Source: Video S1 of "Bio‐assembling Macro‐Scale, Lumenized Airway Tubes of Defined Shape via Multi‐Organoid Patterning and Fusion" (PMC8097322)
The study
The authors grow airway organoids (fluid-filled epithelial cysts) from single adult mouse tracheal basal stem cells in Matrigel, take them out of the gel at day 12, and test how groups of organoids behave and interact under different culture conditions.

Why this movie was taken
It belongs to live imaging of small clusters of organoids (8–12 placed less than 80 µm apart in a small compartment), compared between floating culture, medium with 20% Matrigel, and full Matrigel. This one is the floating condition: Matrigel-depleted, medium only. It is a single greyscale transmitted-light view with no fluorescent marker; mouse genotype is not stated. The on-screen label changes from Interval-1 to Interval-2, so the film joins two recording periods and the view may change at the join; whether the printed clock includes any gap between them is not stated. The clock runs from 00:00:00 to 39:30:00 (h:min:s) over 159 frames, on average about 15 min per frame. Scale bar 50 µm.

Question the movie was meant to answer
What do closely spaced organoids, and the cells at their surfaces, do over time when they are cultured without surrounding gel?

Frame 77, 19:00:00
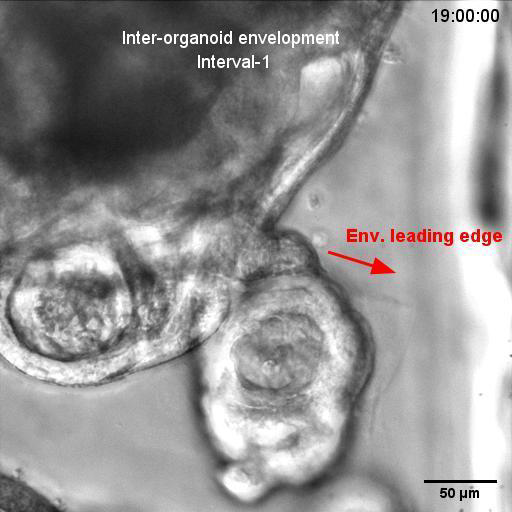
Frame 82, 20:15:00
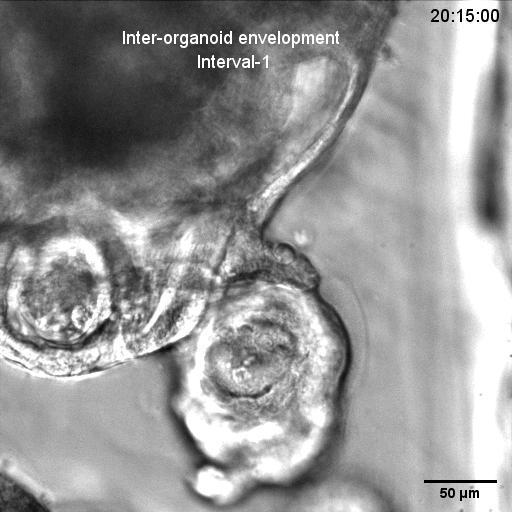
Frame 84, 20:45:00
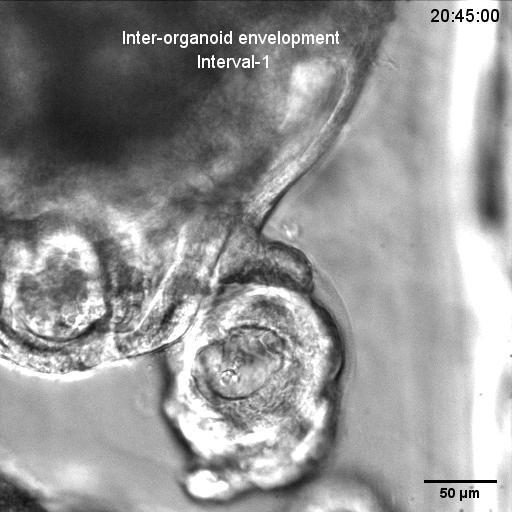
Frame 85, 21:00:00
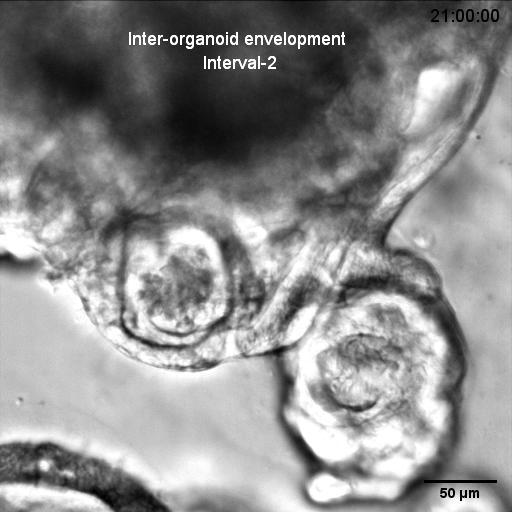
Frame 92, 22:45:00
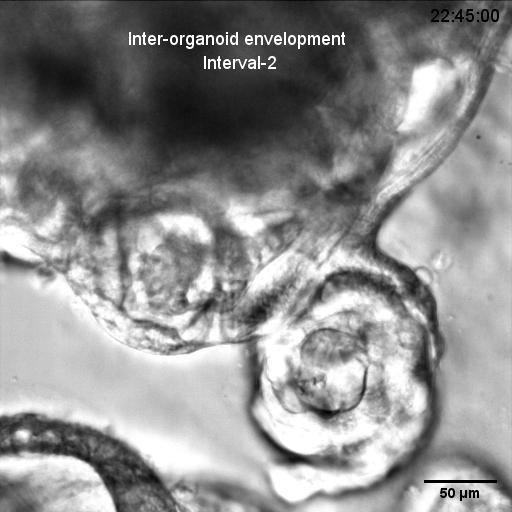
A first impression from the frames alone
Very thin films span gaps first, and thicker tissue later lies along nearly the same lines. Seen: an arc-shaped film hangs off the third cyst's flank near 20:15-20:45, and the tissue front occupies that flank by 22:30-22:45. A fine line reaches toward the fourth cyst by 25:00-25:45, and a tissue band lies there by 27:00. On the opposite side a faint oblique film edge shows by 24:30, steepens through 25:45-28:00, and becomes a dark, tissue-like band by 29:15. Inference: the film may be matrix or mucus pulled taut and used as a suspended substrate, or an extremely thin cell sheet that later thickens. Either would explain how cells cross open medium without gel. The opposite-side case is clearest because the faint edge and the band can be compared across successive frames. Three sites share the order film then tissue, but order does not prove cause.

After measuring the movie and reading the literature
Faint films span gaps before tissue crosses
In one filmed cluster of airway organoids without added gel, barely visible films were present at all three examined sites before thicker tissue was, and at two of the three the tissue was seen to advance along the film; whether the film guides it was not tested.

Airway organoids freed from Matrigel and left close together grow cell bridges that become a shared skin. The first reader saw faint films across gaps before the tissue. What decides their meaning could not be tested here: nothing labels the film, nothing cuts it, there is one focal plane, one cluster, and no bridge that formed without a film.

What is seen: a film came before thick tissue at three of three sites. Tissue was watched advancing along the film at two of three, and that advance was measured at one.

At the left-hand gap a pale edge is fitted from the start of the second recording (21:00), 5.75 h before tissue enters the measured strip. It swings from about 40 to 75 degrees as the cysts draw together, although my seeds followed that swing by eye and the controls had a smaller search. From frame 108 a dark tongue climbs it, 29 µm in 1.5 h, while the film ahead stays pale. A looser threshold makes the climb uneven. The upper stretch darkens within about three frames, so its mode is unknown.

At the fourth cyst a line about 50 µm long joins the envelope tip from frame 101, above controls, but only about an hour before tissue runs down it. It could be the cells' own protrusion.

The third site shows film then tissue, but not 'same line'. The arc is the collapsed end of a wing-shaped film that was on the third cyst when it arrived, about seven hours earlier. Tissue later covers that flank, but the splice hides the change. This is the best evidence that at least one film was not made by the advancing front.

I infer a thin matrix film, left from the gel or made by the organoids and tightened as they gather. A very thin cell sheet is not excluded at two sites. Guidance is unproven: a taut film and taut tissue between the same cysts would share nearly one line, and the front speed is ordinary for the paper's floating condition.

The paper's Fig 2a plots this cluster as cellular bridges begun at contact, and the text, supplement text and figures I looked at mention no film. Three other movies begin after contact and cannot test it. The nearest opened outside paper describes organoid migration and fusion inside gel. Matrix linking distant cells is known elsewhere (abstract). Left as new is the order of film then tissue in this one cluster.

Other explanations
1. Very thin cell sheet, lamella or protrusion that later thickens (about 30%). For: continuous with tissue at site 2, where the line appears only about 1 h ahead; fast upper darkening at site 3. Against: site 1 film is already on the arriving cyst with a free corner; site 3 has a discrete climbing front. Not excluded at sites 2 and 3.
2. Pre-existing thick sheet rotating into focus (about 10%). For: one plane, moving cysts, refocus at 85, contrast jump at 115. Against: a travelling front at 108-114, though non-monotonic at threshold -40.
3. Film is real but incidental to bridging (overlaps the above; about as likely as guidance). For: tangent geometry, ordinary speed, no film-free comparison. Against: site 2 tip points along the line before thick tissue reaches the cyst.
4. Optical halo or compression edge (<5%). Against: lines move with objects over many frames and exceed displaced controls, with the control limits stated.
5. Mucus rather than matrix: cannot be separated here; unfused cysts carry fibronectin on the basal side (paper), which weakly favours matrix.

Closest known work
Nearest opened: PMC8097322 (source): same movie and bridges; reports cell envelopes after contact. What is left as new is only the films that precede thick tissue at 3 of 3 sites in this cluster.
PMC6514079 (opened, passages): chicken intestinal organoids move 10-20 µm/h in Matrigel and fuse on collision; fusion is prevented by a ROCK inhibitor. Same: organoid migration and fusion. Differs: inside gel; no film or guided bridge in the passages read.
Abstract only: PMC9424768, airway smooth muscle cells interact at a distance through Matrigel with collagen and connect - the nearest idea, but mesenchymal cells on a gel bed; PMC4309897, epithelium closes non-adherent gaps by actomyosin tension - a substrate-free rival; PMC4799373, fibroblasts assemble a thickening matrix while closing a gap in collagen.
Ten keyword searches (24-27, 31-36 in part) found no paper on films preceding organoid bridges; that does not prove absence.

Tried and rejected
Unconstrained gradient tracker at site 3 jumped to cyst outlines and was dropped for a seeded line fit. First front finder, without contiguity, gave false fronts before frame 108 and was replaced. Linking the site-1 film to the site-2 line across the splice was considered and dropped as unsupported. No film-free bridge was found, so there is no negative case. My earlier claim that at least half the site-3 band forms by advance is narrowed to the measured 42 px (29 µm). Not run, because the tool limit was reached: two-sided, equal-search controls for the line fit, and viewing the remaining figures.

